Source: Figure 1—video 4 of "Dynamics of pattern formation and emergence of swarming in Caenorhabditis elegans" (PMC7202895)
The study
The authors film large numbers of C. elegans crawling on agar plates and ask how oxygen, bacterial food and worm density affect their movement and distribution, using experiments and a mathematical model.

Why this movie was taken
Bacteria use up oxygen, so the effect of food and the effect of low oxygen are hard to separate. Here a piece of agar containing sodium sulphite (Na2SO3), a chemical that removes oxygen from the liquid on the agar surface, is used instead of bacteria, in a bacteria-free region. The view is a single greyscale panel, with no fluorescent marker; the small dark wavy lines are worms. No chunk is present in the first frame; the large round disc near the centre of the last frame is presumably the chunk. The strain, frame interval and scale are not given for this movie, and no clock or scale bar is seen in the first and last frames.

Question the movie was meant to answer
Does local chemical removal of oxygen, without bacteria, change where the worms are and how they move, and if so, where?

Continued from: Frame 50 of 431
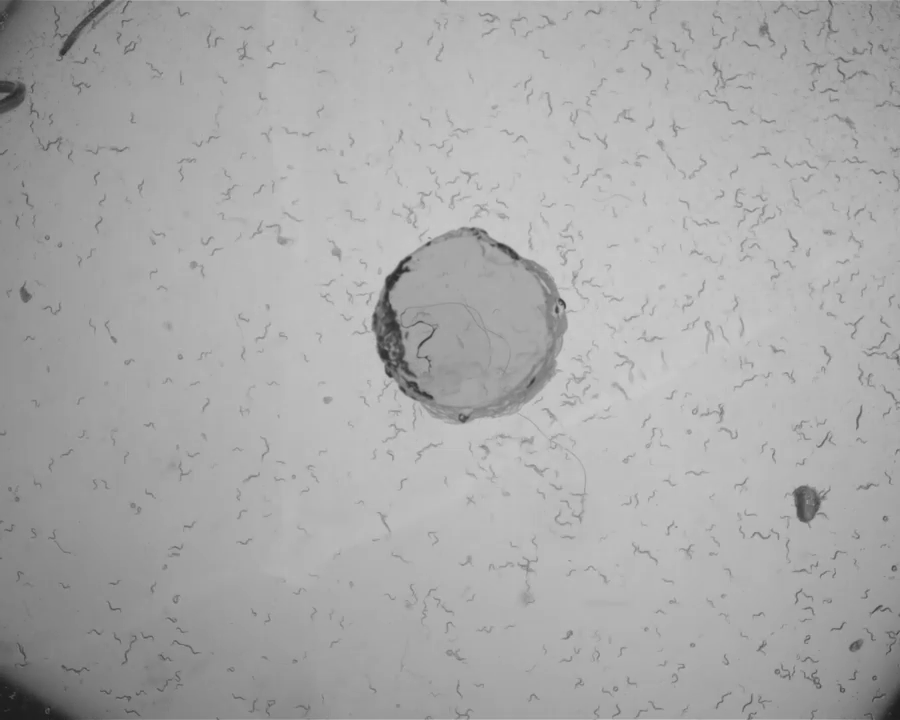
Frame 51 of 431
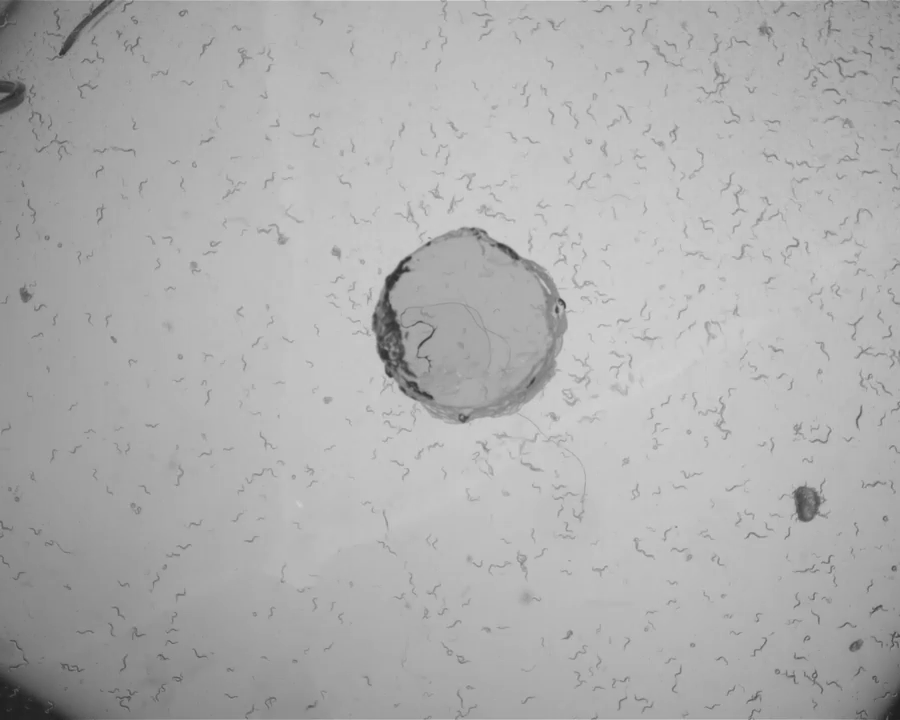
The worms hold their loose band around the sulphite chunk, although contacts within it shift. On the lower part of the crowded-side flank some have spread apart and others are curled together in a small knot, but the band as a whole is as dense as one frame earlier, still well over twice the density of distant agar. Individual traffic is therefore rapid while the gathering persists, as expected if worms pass through a favourable zone more slowly than elsewhere and are replaced as they leave. The strip at the rim and the sparse-side flank remain thinly occupied.

Farther out from the crowded flank, the smudged worms have changed posture most: long, open bodies are now folded or coiled in nearly the same places. That supports animals bending in liquid or below the surface, with little grip for crawling.

Short worm-like ends fringe the dark body again, so its smoother outline was temporary and fits repeated visits. One large worm nearby stays put, while the other appears to have bent into a curve, so it is probably not immobile.

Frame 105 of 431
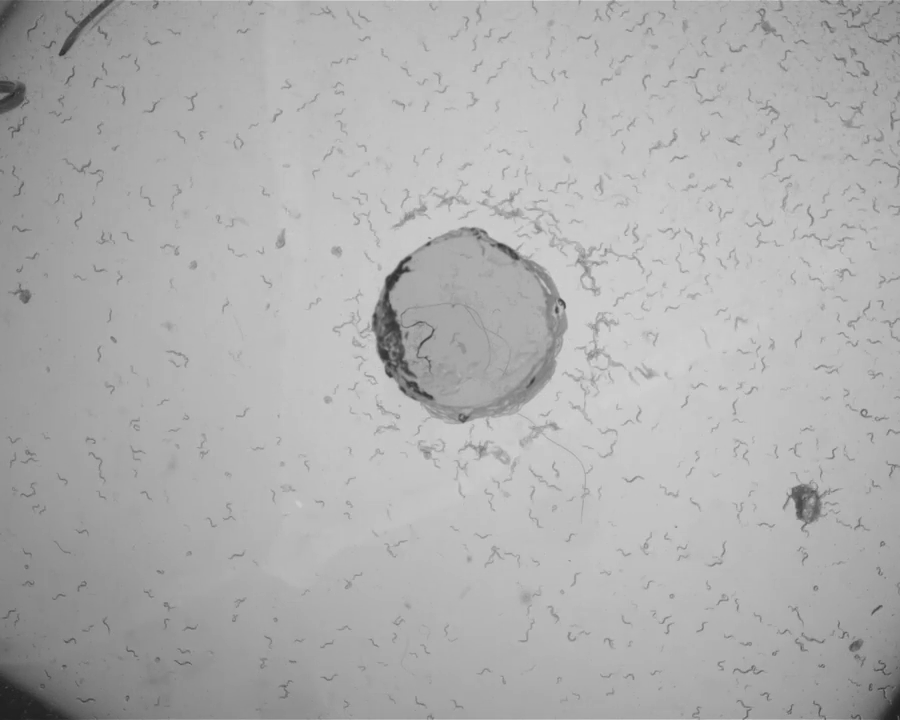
The worms' loose band around the sulphite chunk has condensed into a broken ring of touching bodies, about two body lengths out and seven times as dense as distant agar. Knots formed above, below and on the crowded-side flank at about the same time and then linked, so that most worms there now lie in clusters. The inner border has shifted slightly outward, leaving a nearly empty strip. The sparse side has fewer worms, lying closer to the rim, probably because fewer arrive there.

Lone worms just inside the ring advance only about 70% as far per frame as distant ones, which supports slower crawling or more reversals there. Worms probably slow where oxygen is intermediate and turn back where it is too low. In other work worms avoid both 21% and about 1% oxygen; URX, AQR and PQR drive the first response, but escape from 1% does not need them or BAG [PMC9249223]. A spreading sink would push the preferred zone outward. Salt or osmotic repulsion could also clear the strip, but alone would not easily explain the packing outside it. Contact between worms may strengthen the clusters.

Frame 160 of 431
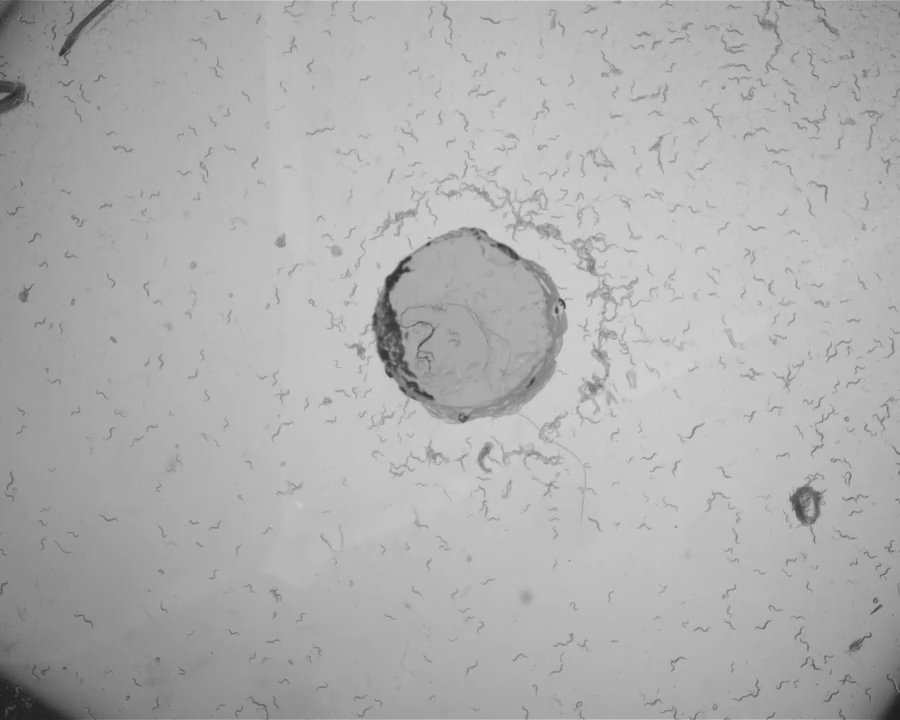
The worms are holding a preferred zone around the sulphite chunk, and more of them have joined it while distant agar thins. Scattered knots have become a denser, more continuous band of about the same width. On the crowded side the knots repeatedly linked and came apart, but the gap between the upper and lower groups has now largely closed into a chain of overlapping bodies. Worms thus seem to be exchanged within a lasting zone, not trapped in permanent clumps.

The band has a sharp inner edge and a ragged outer one, with single worms still outside. This suggests that worms turn back at a steep inner limit, probably very low oxygen, and slow or turn more as they come in from air-like levels. Salt could still set that inner limit. The border has crept outward by about a third of a body length around most of the chunk, so sulphite or its oxygen-poor zone is probably still spreading.

Beneath the chunk, a few worms have gathered along a fine curved line, perhaps the edge of a trapped gap. The sparse side remains thinly populated. A branched cluster has also grown far away, near the edge of the crowded side, so contact or local surface conditions can gather worms without the chunk.

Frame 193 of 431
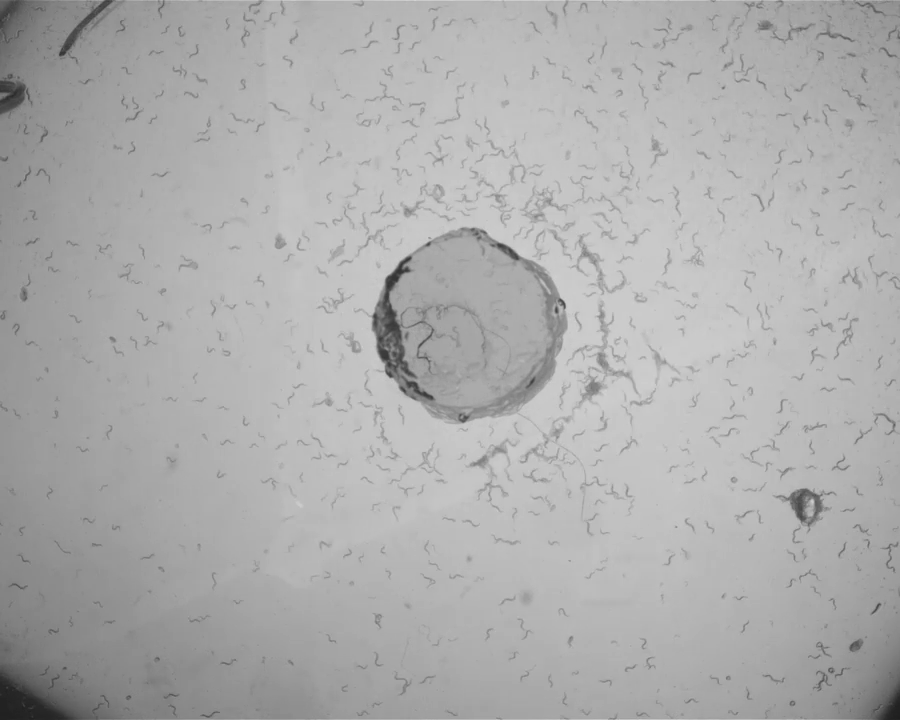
The worms are still held in a zone around the sulphite chunk, but its inner limit has stopped advancing, weakening my frame 160 suggestion that the sink was still spreading. Sulphite's oxygen consumption may for now be balanced by resupply from air, though a stable salt boundary could look similar.

Above the chunk, the linked chain has loosened into a broader crowd of mostly separate worms, while the strip next to the rim stays nearly empty. Worms can therefore stay in the zone without being tightly joined, as expected if each slows or turns in suitable oxygen. On the crowded-side flank, they first packed into a thin, continuous chain, which then repeatedly branched and re-formed. A compact knot at its lower end has lasted, so contact or moisture probably adds local holding.

Smudged worms just beyond this flank shifted and bunched into a branched bundle, now nearly touching the chain. Some are evidently not stuck in place as I suggested; a wet film may be drawing them together.

Beneath the chunk, more worms now line the fine curved edge and move inside it. In other work worms stop moving without oxygen [PMC3873275], so that pocket is probably not fully anoxic.

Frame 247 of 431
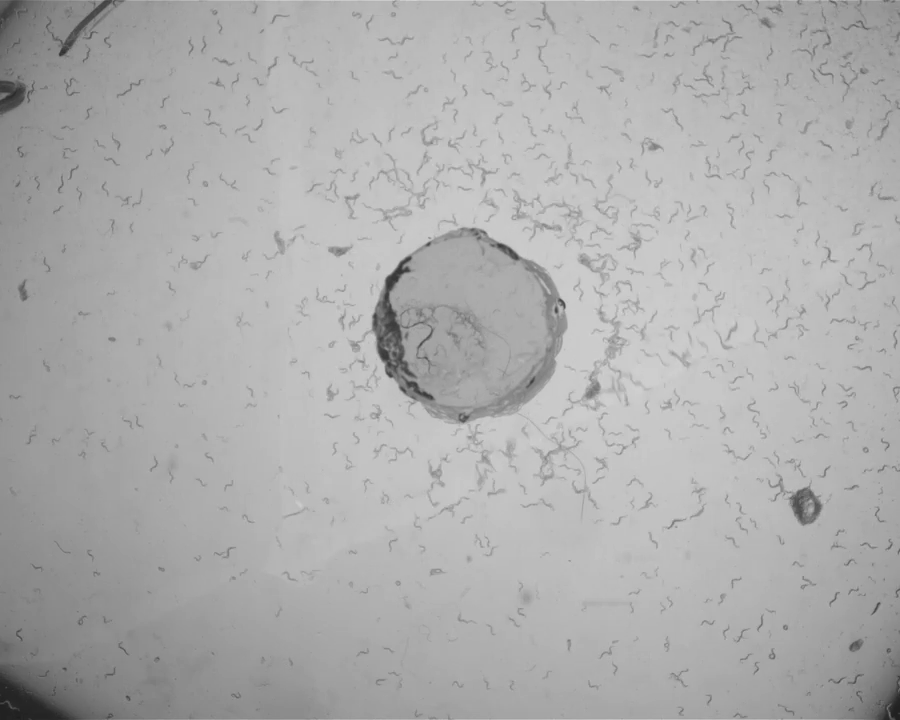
The worms are still retained around the sulphite chunk, but their band is broadening into a wider, looser crowd. Its outer edge has spread by most of a body length and its densest part has thinned, while the inner edge has hardly moved overall, so about the same number of animals now use a wider zone. A gentler oxygen gradient would produce this, as would crowding that pushes worms outward. On the crowded side, the thin chain opened into a wider mesh, broke apart and partly re-formed. That fits worms turning back at a lasting limit while others replace them, though oxygen and salt remain inseparable as its cause. The dark knot low on the chain persists, suggesting local holding by contact or moisture.

On the sparse-side flank worms now come closer to the chunk, and a few approach its lower rim. The empty strip is therefore uneven, perhaps because sulphite spreads or oxygen returns unequally.

The smudged bundle joined the chain, then separated into scattered bodies, supporting temporary grouping in a wet film. Beneath the chunk, worms have moved inward from the curved edge and form shifting clusters, so they remain active in the pocket.

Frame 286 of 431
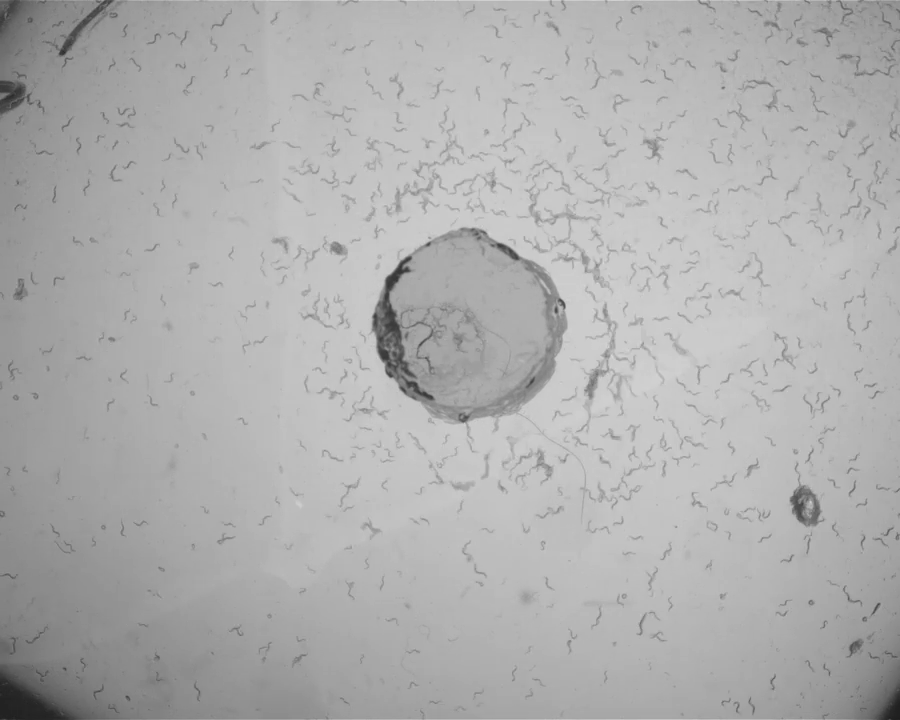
The worms keep a holding zone around the sulphite chunk while its membership and packing keep turning over; the zone holds nearly the same number throughout, which suggests a steady balance of arrivals and departures. On the crowded side, the chain spread into a mesh, branched outward, and finally drew into a narrow, nearly continuous line, yet its inner edge barely moved. Worms probably turn back there at a stable limit, and slow or turn more just outside it; whether very low oxygen or salt sets that limit is still unresolved. On the sparse-side flank, by contrast, the worms that had come close have moved outward again. Below the chunk, the earlier knots have dispersed and a different cluster has formed, so position outlasts individual contacts.

The low knot on the chain is the exception: it has stretched along the border but not dispersed, favouring contact or moisture as extra holding.

Just outside it, smudged worms repeatedly fanned out side by side, bunched and spread again, and fewer remain now. Capillary forces in a wet film could align and gather them, so this grouping should not be read as oxygen preference alone. Beneath the chunk, the worms inside the curved edge have become more numerous and more active.

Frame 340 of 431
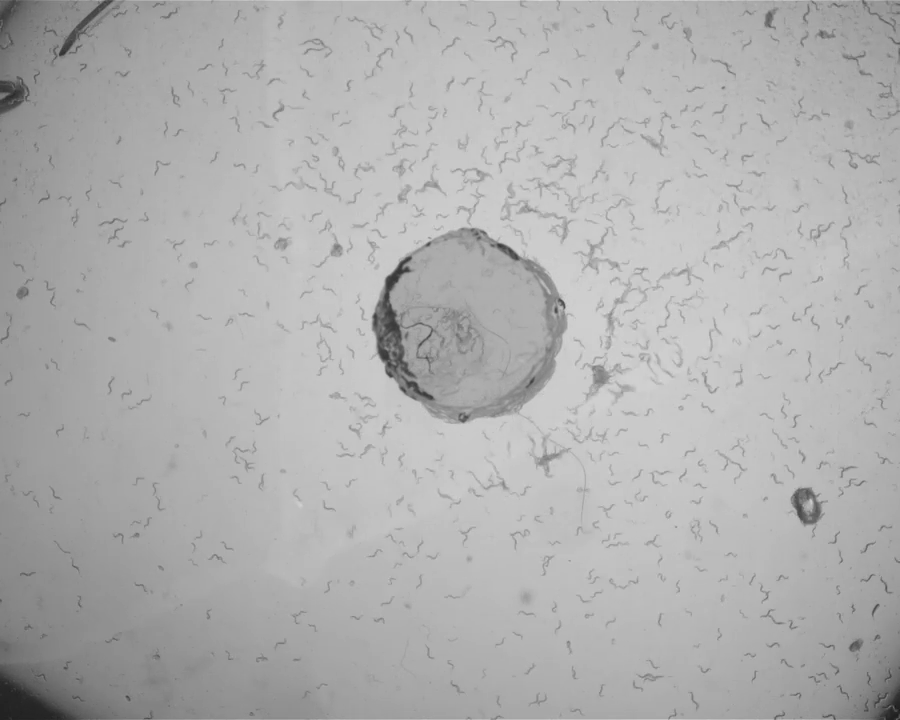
The worms' holding zone around the sulphite chunk is loosening and moving outward. Its inner edge has retreated by about half a body length overall, most below the chunk and on the sparse-side flank and least on the crowded side, and its densest part has moved out too. The zone now holds somewhat fewer worms, especially just below the chunk. If sulphite were simply running out, worms should edge inward; an oxygen-poor or salty area that is still spreading, with a gentler slope at its border, fits better. Reduced responsiveness or renewed food search could also release some animals.

On the crowded side the narrow chain broke up: its low knot drew into a compact, star-shaped cluster in nearly the same place, while a branched line extended outward. A second cluster below the chunk also tightened and lasted, strengthening the case for contact or moisture holding worms locally.

Beneath the chunk, a crowd of live worms clumps and spreads between the fine curved line and one unchanging dark branch, probably a crack. They move vigorously, so oxygen there is probably not exhausted, perhaps because air is trapped in a gap.

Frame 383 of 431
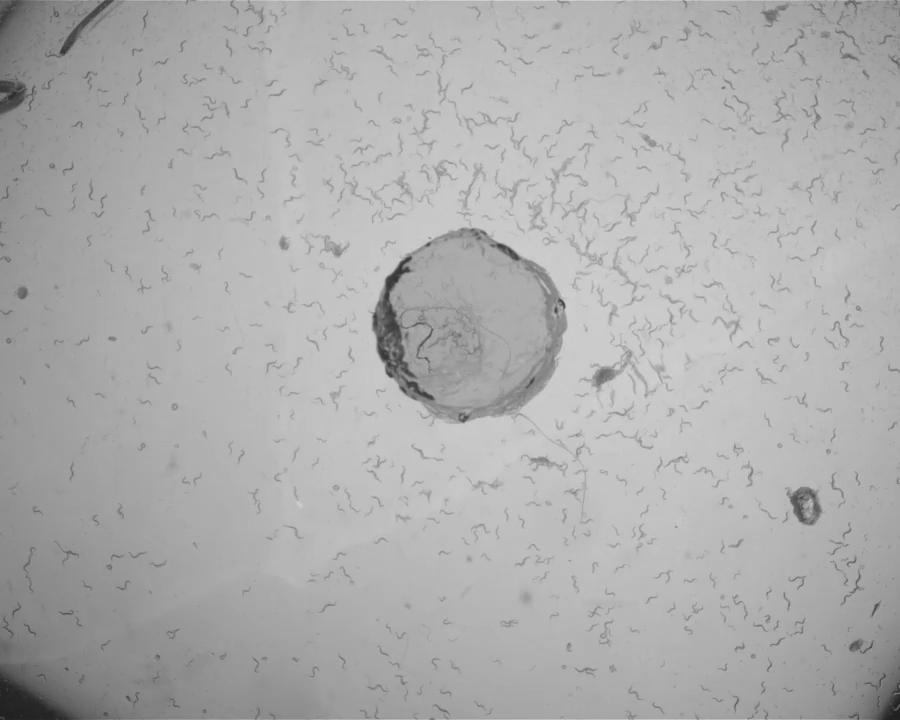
The worms' holding zone around the sulphite chunk is becoming looser and wider. A crowd remains above the chunk and on the crowded-side flank, while the sparse-side flank has lost nearly a third of its worms. On the crowded side, the narrow chain opened into a mesh, regrouped and finally loosened into many separate bodies. Single worms strayed between this crowd and the rim partway through, but the strip is again nearly empty, and the crowd's inner edge now lies about half a body length farther out. The avoided area has therefore not shrunk, which argues against a collapsing sink; a still-spreading zone with a shallower border, in oxygen or salt, fits better. Lone worms close to the chunk now advance nearly as far per frame as distant ones, so whatever slowed them there has weakened.

The star-shaped knot persists, now stretched obliquely, with worms fanned side by side just outside it, again suggesting contact or a wet film. The cluster below the chunk flattened, broke up and left only a smaller group, so I overstated at frame 340 how firmly contact held it.

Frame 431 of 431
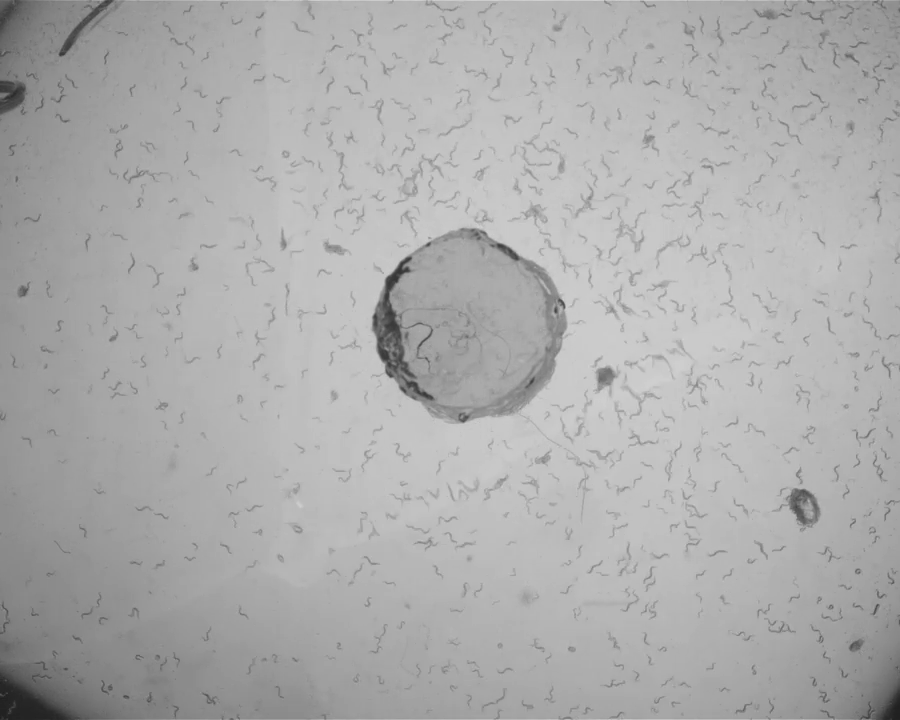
The worms end the movie as a loose, wide halo of mostly single animals around the sulphite chunk, still over three times as dense as distant agar and denser above it and on the crowded-side flank. On that flank they briefly re-formed a chain reaching the star-shaped knot, which then opened into a mesh and scattered. A few worms lie closer to the rim there, but the strip remains mostly empty and the halo's inner edge, now about three body lengths out, has crept outward again. The softening therefore looks like a spreading, shallower gradient and gives no sign of oxygen returning at the chunk; salt or changing responsiveness could do the same.

The knot has outlasted the chain, contracting into a compact mass while smudged worms beside it regrouped, so contact or a wet film probably holds it. Beneath the chunk, the moving worms have become sparser around the unchanged dark branch, suggesting departure, though none is seen leaving.

Overall, the standoff crowd supports local retention without bacteria, but without oxygen measurements or a salt control the cause stays probable, not proven.

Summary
C. elegans worms crawl by passing bends along the body, and in other work they avoid both 21% and about 1% oxygen [PMC9249223]. Here several hundred worms first roamed bare agar singly, about three times denser on one side than the other (frames 1–5). The sulphite chunk was in place by frame 6. A faint stand-off band was filling by frame 37; by frame 43 it was denser than any comparable patch elsewhere, and by 50 it was over twice as dense as distant agar. By 105 the worms had formed a broken ring of touching bodies two body lengths from the rim, densest near 160 as a nearly continuous chain on the crowded side. From 193 to 286 the inner edge moved little while the crowd broadened. From 340 the ring loosened and kept moving outward, ending at 431 as a wide halo whose inner edge lay about three body lengths out. Frame intervals are unknown and the earliest frames are probably more widely spaced, so these stages cannot be converted to minutes.

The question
Yes for position, partly for movement. After a sulphite chunk without bacteria was added, worms gathered around it at a distance and left a mostly empty strip beside the rim: compare frame 7 with frames 43–51 and the ring at 105–286. They gathered above, below and on the crowded-side flank, less on the sparse side, where fewer arrive. Lone worms that could be followed within about two body lengths of the rim advanced some 20–30% less per frame than distant worms for most of the movie, which fits slower crawling or more reversals; distant worms did not change. Worms inside clumps could not be followed. In the study's own oxygen-indicator movie, a similar chunk made a zone of oxygen loss that spread beyond its rim by about a third of the chunk's radius in some twenty minutes and lasted at least fourteen more after the chunk was lifted. The ring's outward creep resembles that spread. Still, no oxygen was measured on this plate and there is no inert-chunk or salt control, so low oxygen is the probable cause, not a proven one.

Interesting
First, the empty strip never shrank: its border moved out, paused, then moved out again as the crowd loosened. It may mark the oxygen level at which worms turn back, or a salt boundary. I am confident of the edge, not its cause. Oxygen microsensors, a sodium sulphate chunk of matched osmolarity, and mutants could separate these. Loss of gcy-35 should weaken avoidance of high oxygen and loss of osm-9 should weaken osmotic avoidance [PMC4844114], whereas escape from about 1% oxygen needs neither BAG nor the known oxygen-sensing cyclases [PMC9249223].

Second, a compact knot low on the chain outlasted it, remaining at frame 431 when most neighbours were single. Contact or a wet film may hold it, or worms may lower oxygen locally by respiring. Its persistence is clear; the mechanism is a guess. Drier agar, and oxygen measurements inside the knot, could test this.

Third, live worms collected beneath the chunk, inside a fine curved edge, from about frame 160 to 360 and then thinned. In other work worms stop moving without oxygen [PMC3873275], so this pocket probably keeps some, perhaps in trapped air. Oxygen imaging under the chunk would tell.

